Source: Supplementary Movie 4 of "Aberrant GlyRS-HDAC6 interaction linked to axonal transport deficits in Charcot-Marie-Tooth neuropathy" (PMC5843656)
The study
The authors work with mice carrying a dominant mutation in glycyl-tRNA synthetase (Gars P234KY/+) and wild-type littermates (Gars +/+). They culture dorsal root ganglion (DRG) neurons in microfluidic chambers that separate cell bodies from axons, and test how mutation and the HDAC6 inhibitor Tubastatin A (Tub A) bear on axonal transport.

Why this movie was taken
It is the wild-type, drug-treated condition; companion movies show solvent control (0.02% DMSO) and mutant axons. Neurons are from postnatal day 12 Gars +/+ mice, with 2 µM Tub A for 24 h. Nerve growth factor tagged with quantum dot QD655 (QD-NGF) was added to the axon compartment for 3 h, then unbound label was rinsed off. Bright spots are QD-NGF, analysed as QD-NGF-bearing endosomes; the axon itself is not labelled. Live imaging of proximal axon segments, ×100 oil objective, 37 °C. Methods give 1 frame per s for 2 min, but this file has 60 frames, so its exact interval is uncertain. No clock or scale bar; which end faces the cell body is not marked.

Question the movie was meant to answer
How does QD-NGF move, if at all, in wild-type axons treated with Tub A?

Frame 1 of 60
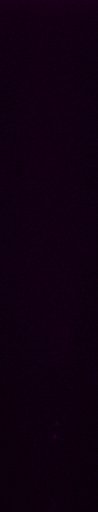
The axon filmed here belongs to a sensory neuron, and its transport machinery carries a survival signal from the distal axon to the cell body. In sensory neurons generally, NGF binds TrkA at the distal axon, the complex is endocytosed, and dynein-dynactin hauls the resulting signalling endosome toward microtubule minus ends, which in axons point to the soma. Kinesins on the same cargo can oppose that pull, so pauses and brief reversals are common.

HDAC6 removes acetyl groups from α-tubulin, among other substrates. Tub A should therefore leave these microtubules more acetylated, a state reported elsewhere to favour motor recruitment, though acetylation is not measured here. Because these neurons lack the Gars mutation, the movie asks how a healthy axon's cargo moves under the drug.

At this moment the axon carries few detectable QD-NGF endosomes: one faint spot with a still dimmer neighbour lies near one end of the segment, and the rest shows only background. The two are probably separate carriers in one axon. Since QD-NGF was given only to the axon compartment, cargo in this proximal stretch has probably already travelled retrogradely from its uptake site. Whether it is running or paused cannot be told from one frame.

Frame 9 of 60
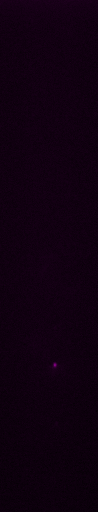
The axon is now moving NGF-bearing endosomes, and the traffic is mostly one-way. A bright QD-NGF carrier enters at the end where the first spots lay and runs steadily up the segment, slowing between frames 6 and 8 without turning back. A dimmer carrier ahead travels the same way, holds still between frames 5 and 6, then advances again. It is probably the brighter spot from frame 1, though it cannot be followed continuously.

Directed runs broken by short holds fit motor-driven transport, not diffusion. Given distal loading, dynein is the likely motor and the soma probably lies ahead. The holds could reflect obstacles, motor detachment or opposing kinesin.

The dimmest spot stays put while others pass, so it is a stalled endosome or stuck label, supporting separate particles. The leading spot's absence at frame 9 may be quantum dot blinking rather than cargo loss. Tub A's contribution cannot be judged without the control.

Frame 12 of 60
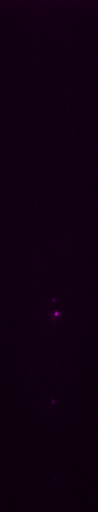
The axon keeps hauling NGF-bearing endosomes the same way, but each carrier sets its own pace. The bright carrier advances in every frame, with its longest step between frames 10 and 11, while the dimmer one ahead barely moves from 9 to 10, then resumes, so the gap shrinks by more than half without a merger. Two cargoes in one axon moving at unequal speeds argues against bulk flow or stage drift. Their motor teams probably differ in engaged dynein or meet different obstacles.

The leading spot's return supports blinking or a brief focus change rather than cargo loss, and a trace of it was already present at frame 9. The bright carrier's dip at frame 11 and recovery at 12 likewise need not mean gain or loss of NGF.

Behind them, a faint carrier is visible slightly ahead of a dim spot seen at frame 9, possibly the same one after an undetected interval. Fainter signals near the entry end suggest more cargo arriving.

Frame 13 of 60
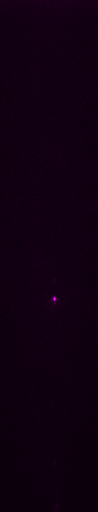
The axon keeps both leading endosomes moving the same way, and the front one now pulls away again. The bright carrier advances to about where the dimmer one sat a frame earlier, while the dimmer one takes a slightly longer step, so the gap that had been closing widens by roughly a third. The two now lie almost in line along the axon, so they may share a microtubule or bundle. If so, the slower phase of the front cargo was probably a temporary hindrance or weak motor engagement rather than a fixed property of that endosome.

The bright carrier's rise in signal could suggest that the two merged, but the faint spot ahead makes continued separate travel likelier. The front cargo's dimming again fits blinking or defocus.

Behind them, the trailing carrier has almost faded from view, so its motion cannot be judged. Nearer the entry end, one faint spot appears ahead of a trace seen at frame 12 and another lies at the edge, supporting continued arrival of cargo.

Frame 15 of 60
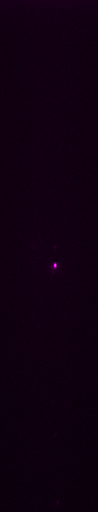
The axon's two leading endosomes keep advancing without reversal, but their speeds vary independently. From frame 13 to 14 the bright carrier takes a short step while the front one takes about twice that, widening the gap by roughly half; by frame 15 the bright carrier has surged and the gap is back near its earlier size. This supports a changing speed rather than one fixed for each endosome, probably as dyneins engage and release or local drag changes.

The front cargo brightens at frame 14, showing clearly that the two remain separate, then dims again, as blinking or defocus would produce.

Farther back, the axon contains both moving and nearly halted cargo. One faint carrier probably advances in two shortening steps, while the trailing one reappears at frame 14 and seems to hold its place. The spot near the entry edge barely shifts, so I would no longer count it as clear evidence of fresh arrival; it may be paused.

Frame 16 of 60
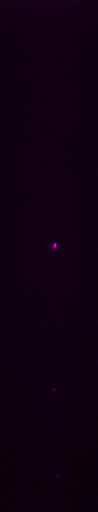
The axon keeps its bright endosome running the same way, and two carriers that had been nearly halted behind it now move too. The bright carrier reaches almost exactly where the front cargo sat a frame earlier, again suggesting a shared microtubule or bundle. The front cargo is not visible. It has dimmed repeatedly, so blinking or defocus is likely, but overlap with the bright carrier is possible. That carrier's slightly longer shape could reflect overlap or movement during the exposure, and its signal does not clearly rise, so fusion is not shown.

Farther back, the trailing carrier, which had held its place since frame 12, steps forward by a little over half the bright one's step; its position and brightness fit the held cargo better than the dimmer carrier that was advancing behind it, which would have needed its largest leap so far. The spot near the entry edge advances even farther than the bright carrier, if it is the same particle, so it was probably a paused endosome rather than stuck label. In both, dyneins may have re-engaged or cleared an obstacle. The dimmer carrier between them is no longer clearly detectable, so its motion cannot be judged.

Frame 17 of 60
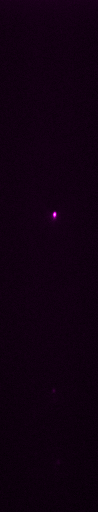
The axon now shows running and halted cargo side by side. The bright NGF-bearing endosome makes a long forward step, while the faint carrier behind it, which had just stepped ahead, holds its place; its tiny backward shift is too small to call a reversal. The spot nearest the entry end advances again, less than half as far as the bright one, which strengthens the case that it is a moving endosome rather than stuck label. A local hold while cargo moves both ahead and behind argues against an axon-wide stall. The halted carrier's dyneins may have detached, met an obstacle or been balanced by kinesin.

The front cargo is still not visible. The bright carrier has become brighter, so overlap or joint travel with the front cargo is possible, but quantum dot fluctuation or better focus would look the same. Its dim trailing haze does not resolve a second endosome, so fusion remains unproven.

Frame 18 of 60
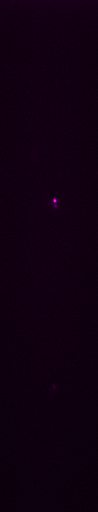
The axon now carries two closely spaced QD-NGF signals where frame 17 showed one bright spot with a haze behind it, so the bright carrier probably has a travelling companion. The bright endosome makes another clear forward step, and a dimmer spot sits just behind it, slightly to one side and ahead of where the bright one was a frame earlier. If the haze was that companion, both advanced by similar amounts. It may be the missing front cargo, overtaken while the two overlapped, which would weaken the case for fusion and could mean passing on neighbouring microtubule tracks. A single endosome that held briefly and then jumped during the exposure could also leave a dim second image. The bright spot's drop in signal fits either reading, or blinking.

The halted carrier farther back moves forward about a third as far, so its hold was short, probably ending as dyneins re-engaged. The spot nearest the entry end is no longer detectable and cannot be followed.

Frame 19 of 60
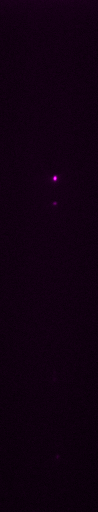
The axon has now clearly separated the bright endosome from its dim companion: one runs while the other nearly stalls. The bright NGF-bearing carrier takes another long forward step, while the dimmer spot moves only about a tenth as far, so the gap opens roughly fivefold. The dim spot does not reach the position the bright one held a frame earlier, which makes an after-image of one jumping endosome less likely than two carriers. The companion may be the missing front cargo, now overtaken, although a small carrier splitting off the bright endosome would look similar. They lie in line again, so the companion's slowing is probably local to its own motors or track, with dyneins detached or opposed by kinesin.

Farther back, the previously halted carrier has faded almost to background; its faint trace suggests a modest advance. Nearer the entry end, a dim spot appears that may be the carrier lost at frame 18 or a later arrival.

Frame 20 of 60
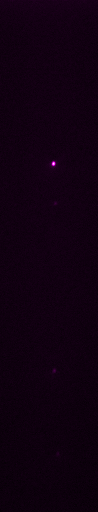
The axon now holds the dim companion still while the bright NGF-bearing endosome runs on. The bright carrier makes another clear forward step, but the companion stays within detection limits of its frame 19 position, widening the gap by roughly 60%. Its near-stall has become a full hold, and its persistence in place further weakens the after-image explanation. Its dyneins have probably detached, met an obstacle or been balanced by kinesin, while the bright cargo's motors stay engaged. The companion also dims, as the front cargo did repeatedly, which fits the overtaking idea but does not prove identity. Its fading and the bright carrier's rise need not mean NGF transfer, since the two are well apart; blinking or focus is likelier.

Farther back, the faint carrier is clearer and lies ahead of its frame 19 trace by a little over half the bright one's step, supporting resumed transport. The spot nearest the entry end advances only about a fifth as far, so it is at most creeping.

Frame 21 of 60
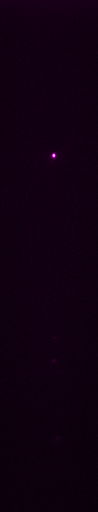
The axon has swapped its fast and slow cargo: the bright NGF-bearing endosome still runs forward but takes only a little over half its previous step, while both carriers behind it cover more ground. The spot nearest the entry end, only creeping before, now takes the longest step, nearly twice the bright one's. The faint carrier ahead of it also advances slightly farther than the bright one. Each cargo slows and speeds up on its own, so a local cause is likelier than an axon-wide change in motor activity. Dyneins may be re-engaging on one endosome while obstacles or opposing kinesin slow another.

The stalled companion is no longer detectable. Rejoining the bright carrier would have required a leap several times that carrier's step, so blinking, or defocus, is likelier than fusion. A very faint spot appears ahead of the faint carrier, too far back to be the companion; it is probably another endosome becoming detectable, but its motion cannot be judged yet.

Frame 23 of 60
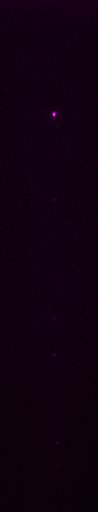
The axon's bright NGF-bearing endosome keeps its reduced pace for another frame, then surges: its step from frame 22 to 23 is about three times the one before, with no reversal. Such rapid recovery fits a brief obstacle or partial motor disengagement better than lasting loss of dynein.

Behind it, the very faint spot first noticed at frame 21 advances in both frames, taking the longer step second, so it behaves as a moving carrier. The faint carrier following it takes a small step, then essentially holds, widening their gap by over half; its local motors or track probably differ.

A dim spot reappears in the stretch between these carriers and the bright one. It may be the lost companion, which would support blinking or defocus over fusion, but whether it moved while unseen is unknown.

Nearest the entry end, the signal nearly vanishes, then returns slightly farther back. A short reversal, perhaps kinesin-driven, is possible, but so is a different carrier.

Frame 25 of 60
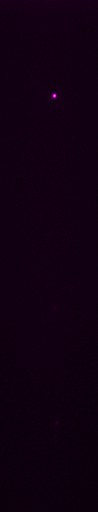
The axon's cargoes again trade running and holding independently. The bright NGF-bearing endosome slows after its surge, then doubles its step from frame 24 to 25, always forward. The carrier nearest the entry end does the opposite: if it is the same particle, it runs almost three times as far as the bright one by frame 24, then nearly stops. Its possible backward shift at frame 23 was therefore not the start of a sustained reversal.

The faint carrier ahead of it advances about twice as far as the bright one, then slips back by roughly a quarter of that step. Kinesin or slack in its dynein attachment could cause this, but the shift is close to the position error for so dim a spot. The stalled carrier behind it leaves only a trace near its old place at frame 24, which suggests a continued hold, and is then undetectable. The possible companion behind the bright endosome is not visible in frames 24 and 25, so its fate remains open; blinking or defocus could explain both losses.

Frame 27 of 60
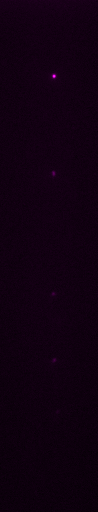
The axon still runs mainly one-way NGF transport, with at least five QD-NGF signals spread along it at frame 27, and again no shared rhythm. The bright endosome always moves forward, its second step more than twice its first. The faint carrier well behind it takes two nearly equal forward steps, so its slip at frame 25 was not the start of a sustained reversal and may have been position error.

A signal back at frame 26 behind that carrier is probably the stalled one; it stays put through frame 27, as if still tethered or blocked. The carrier nearest the entry end holds, then steps forward, closing on it. Running cargo on both sides again points to a local hold.

A dim spot reappears between the faint carrier and the bright one, too far ahead to be the former in one step. It is probably the lost companion, favouring blinking or defocus over fusion. Its elongation along the axon could reflect motion during exposure or two close endosomes.

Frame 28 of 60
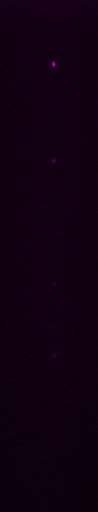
The axon keeps three NGF-bearing endosomes running while a fourth stays tied to one place. The stalled carrier shifts forward by about two-fifths of the bright endosome's step, but this only returns it to where it stood at frame 23. It is therefore better read as a wobble about a fixed site, as a tethered or blocked cargo would make, than as release.

The probable companion, seen once at frame 27, takes a step as long as the bright one's, so their gap hardly changes. It is therefore a moving carrier, and if it is the companion, a cargo that stalled earlier can regain full speed. Its elongation is gone, which makes two close endosomes less likely. The bright spot is now the one stretched along the axon and less intense at its peak, as motion during the exposure would produce, so cargo loss need not be invoked.

The faint carrier takes a slightly shorter step. The carrier nearest the entry end is no longer detectable, so its motion cannot be judged.

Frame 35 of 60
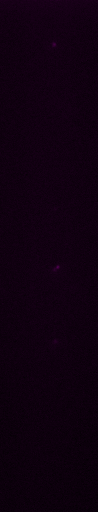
The axon delivers its bright NGF-bearing endosome out of the segment, apparently toward the soma, and lets running cargo leave a stalled one behind. The bright carrier nears the exit by frame 31 and is then gone. The leading spot now is its companion, which runs, nearly halts from 33 to 34, then resumes.

Farther back, the stalled carrier holds its site from frame 28 to 33. Another carrier appears just behind and beside it at frame 29, passes it by 30, pauses to 31, then accelerates, staying on its own side. It may be the rear carrier last seen at frame 27, which lay on that side. A second runner, in line with the stalled cargo, is resolved just ahead of it at frame 30 and runs until 34; where it came from is unclear. Two departures past one held endosome put the block on that cargo or its track. Neighbouring microtubules would explain the offset line, though a second axon in the same bundle would look alike.

By frame 35 the in-line runner has nearly stopped and the offset one catches it; the slanted, elongated signal fits two endosomes abreast rather than fusion. The rearmost spot slips slightly back at 34, then lies ahead at 35, which may mean a restart or a different arrival. The faint carrier far ahead keeps advancing, leaving only a trace at 35.

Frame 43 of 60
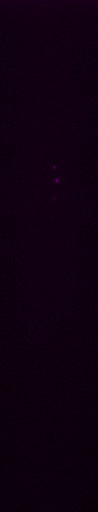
The axon bunches its NGF-bearing endosomes behind a slow one, while keeping them on separate lines. The leader leaves by frame 38. The front carrier of the remaining group creeps, stops from frame 39 to 40, moves on by 42, then slows again. The offset carrier cuts its distance behind it by more than three-quarters overall, although it stands still from 37 to 39 before running again.

The abreast pair of frame 35 is resolved by 37, and two signals lie side by side again at 42. At 43 the offset endosome has pulled ahead on its own side, supporting passage on separate tracks over fusion. The rear signal at 43 could be its neighbour held in place, or the carrier behind advancing as another fades.

The pauses remain individual. From 38 to 39 the offset carrier stands and its neighbour slows, while the carrier at the rear, probably the once-stalled endosome now released, keeps moving; in the next interval the first two run while the front one holds. This argues for local motor or track changes and against an axon-wide stall.

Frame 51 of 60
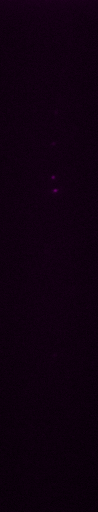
The axon completes an overtaking and then shows its clearest backward movement. From frame 43 to 44 the offset NGF-bearing endosome passes the slow front carrier, and the two stay separate on their own sides. Fusion is therefore unlikely; neighbouring microtubules, or a second axon in the same bundle, fit better. They advance together by 46 and the offset one holds at 47, then moves on at 48.

Its neighbour slips back a little at 47 and in every later frame to 51, ending a clear distance behind its frame 46 position. Over the same frames the carrier close behind holds, and others move forward, which argues against stage drift. Such a gradual return suggests kinesin gaining the upper hand; elastic recoil after dynein detaches is far faster in tethered axonal endosomes [PMC4674899]. A new spot emerges ahead at 49, so the neighbour might instead have run forward and been replaced by a carrier from behind; only the small last step back would then be secure.

A dim leading spot on the offset side is probably the offset endosome after a fast run. Much farther back, a newly detected carrier runs in quickly by frame 50, then stops at 51.

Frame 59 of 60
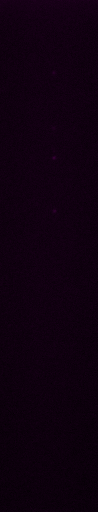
The axon ends this stretch with forward transport restored: the NGF-bearing endosome that had moved backward up to frame 51 holds at 52 and goes forward from 53. The carrier just behind it starts a frame earlier, and between 52 and 54 the two advance by nearly equal amounts. The front one holds at 55 while the rear one slips slightly back, and then they separate: the front one runs on, while the rear one, undetectable at 56, creeps and almost stops by 59.

Ahead of them, another carrier broadly gains speed without reversing, as expected if more dynein engages or drag falls. Three cargoes do not advance from 54 to 55 while this one does, which argues against stage drift or an axon-wide stall. The leader reappears far ahead on its own side, probably the same offset endosome, stands at 57 and 58, and by 59 has either left or blinked.

The distant rear carrier, halted at 51, becomes a fast runner with a short pause at 54 to 55, cutting its distance to the slow one by about two-thirds. This healthy, drug-treated axon therefore sustains stop-and-go, predominantly one-way transport; Tub A's effect still needs the control.

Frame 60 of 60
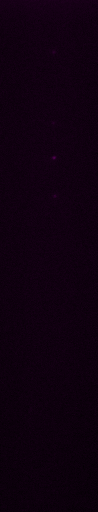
The axon ends the movie with running, slowed and halted NGF-bearing endosomes side by side. The front carrier takes the longest forward step, and the rear runner covers about 70% as far. The next carrier back from the front moves only a little over a quarter of the front one's distance, and the slow endosome behind it stays within position error, so its creep has become a hold. With cargo advancing both ahead and behind, the hold is probably local: dyneins detached, blocked or balanced by kinesin on that endosome.

The held carrier brightens without moving, and the runner is still well behind it, so quantum dot fluctuation or focus explains this better than fusion or added NGF. The runner shortens their gap by over a quarter, but the movie stops before showing whether it passes or queues.

No cargo reverses detectably here, consistent with the forward bias throughout, probably dynein-driven and toward the soma.

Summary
The axon carries NGF in endosomes that are probably hauled by dynein along microtubules toward the soma. Direction is inferred from distal loading, since neither motors nor axon ends are marked. Times are frame numbers because the interval is uncertain.

Few QD-NGF endosomes are detectable at frame 1. A bright endosome then enters and runs forward without detectable reversal, covering similar distances in frames 16–21 and 21–28, so its average pace falls by more than a quarter. It is last seen at frame 31, at the exit. Dimmer endosomes alternate between running and holding independently: a companion is probably overtaken around frames 16–19, stalls, and later runs again.

From frame 29, two moving carriers leave a stalled endosome behind, one passing beside it. Around frames 35–44, carriers bunch, lie abreast and pass without evident fusion. The clearest backward movement is gradual, from about frame 46 to 51; that endosome holds at 52 and goes forward from 53. At frame 60, running, slowed and halted endosomes coexist. Local differences in motor engagement, tracks or obstacles probably explain this.

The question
QD-NGF does move in this wild-type, Tub A-treated axon: mainly one way, in stop-and-go runs, with rare, short backward movement. The movie answers this clearly for direction and pattern. Frames 16, 21 and 28 show sustained advance, 19–20 a hold beside a run, 29–33 passage of a stalled endosome, 46–53 a probable slow reversal and recovery, and 60 mixed states. Stop-and-go movement of labelled NGF is also reported in untreated sensory axons [PMC4735336], so it need not be a drug effect.

It answers only partly overall: absolute speed needs the scale and frame interval, blinking breaks some tracks, and one segment is a small sample. Whether Tub A changes transport is not answered. In the companion solvent-control movie, NGF also moves mainly one way with pauses; its brightest endosome covers about four-fifths as much image distance per frame, if scale and timing match, but one carrier per condition cannot show a drug effect. Rescue requires mutant axons with and without drug, over many axons.

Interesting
1. Endosomes pass one another side by side (frames 29–35 and 43–44), keeping to their own lines. The axon may offer parallel tracks, so one stalled cargo need not block others. I am fairly confident of passing, less of separate microtubules, since two axons lying together would look the same. Membrane labelling and super-resolution microtubule imaging with two-colour QD-NGF would test this.

2. The backward movement before frame 51 builds up over several frames. That favours kinesin winning a tug-of-war over elastic recoil after dynein detaches, which is far faster in tethered axonal endosomes [PMC4674899]. Confidence is low to moderate, because identities blur at frames 48–50. Faster imaging with dynein or kinesin labelling or acute inhibition could separate these.

3. The brightest endosome is also the most persistent forward runner, and the brightest one in the solvent control likewise never visibly reverses. More NGF might accompany more active TrkA or dynein, but these are two endosomes, and brightness also affects detection and depends on focus and quantum dot number. Confidence is low. Relating calibrated brightness to run length across many axons, with TrkA and dynein co-labelled, would test it.

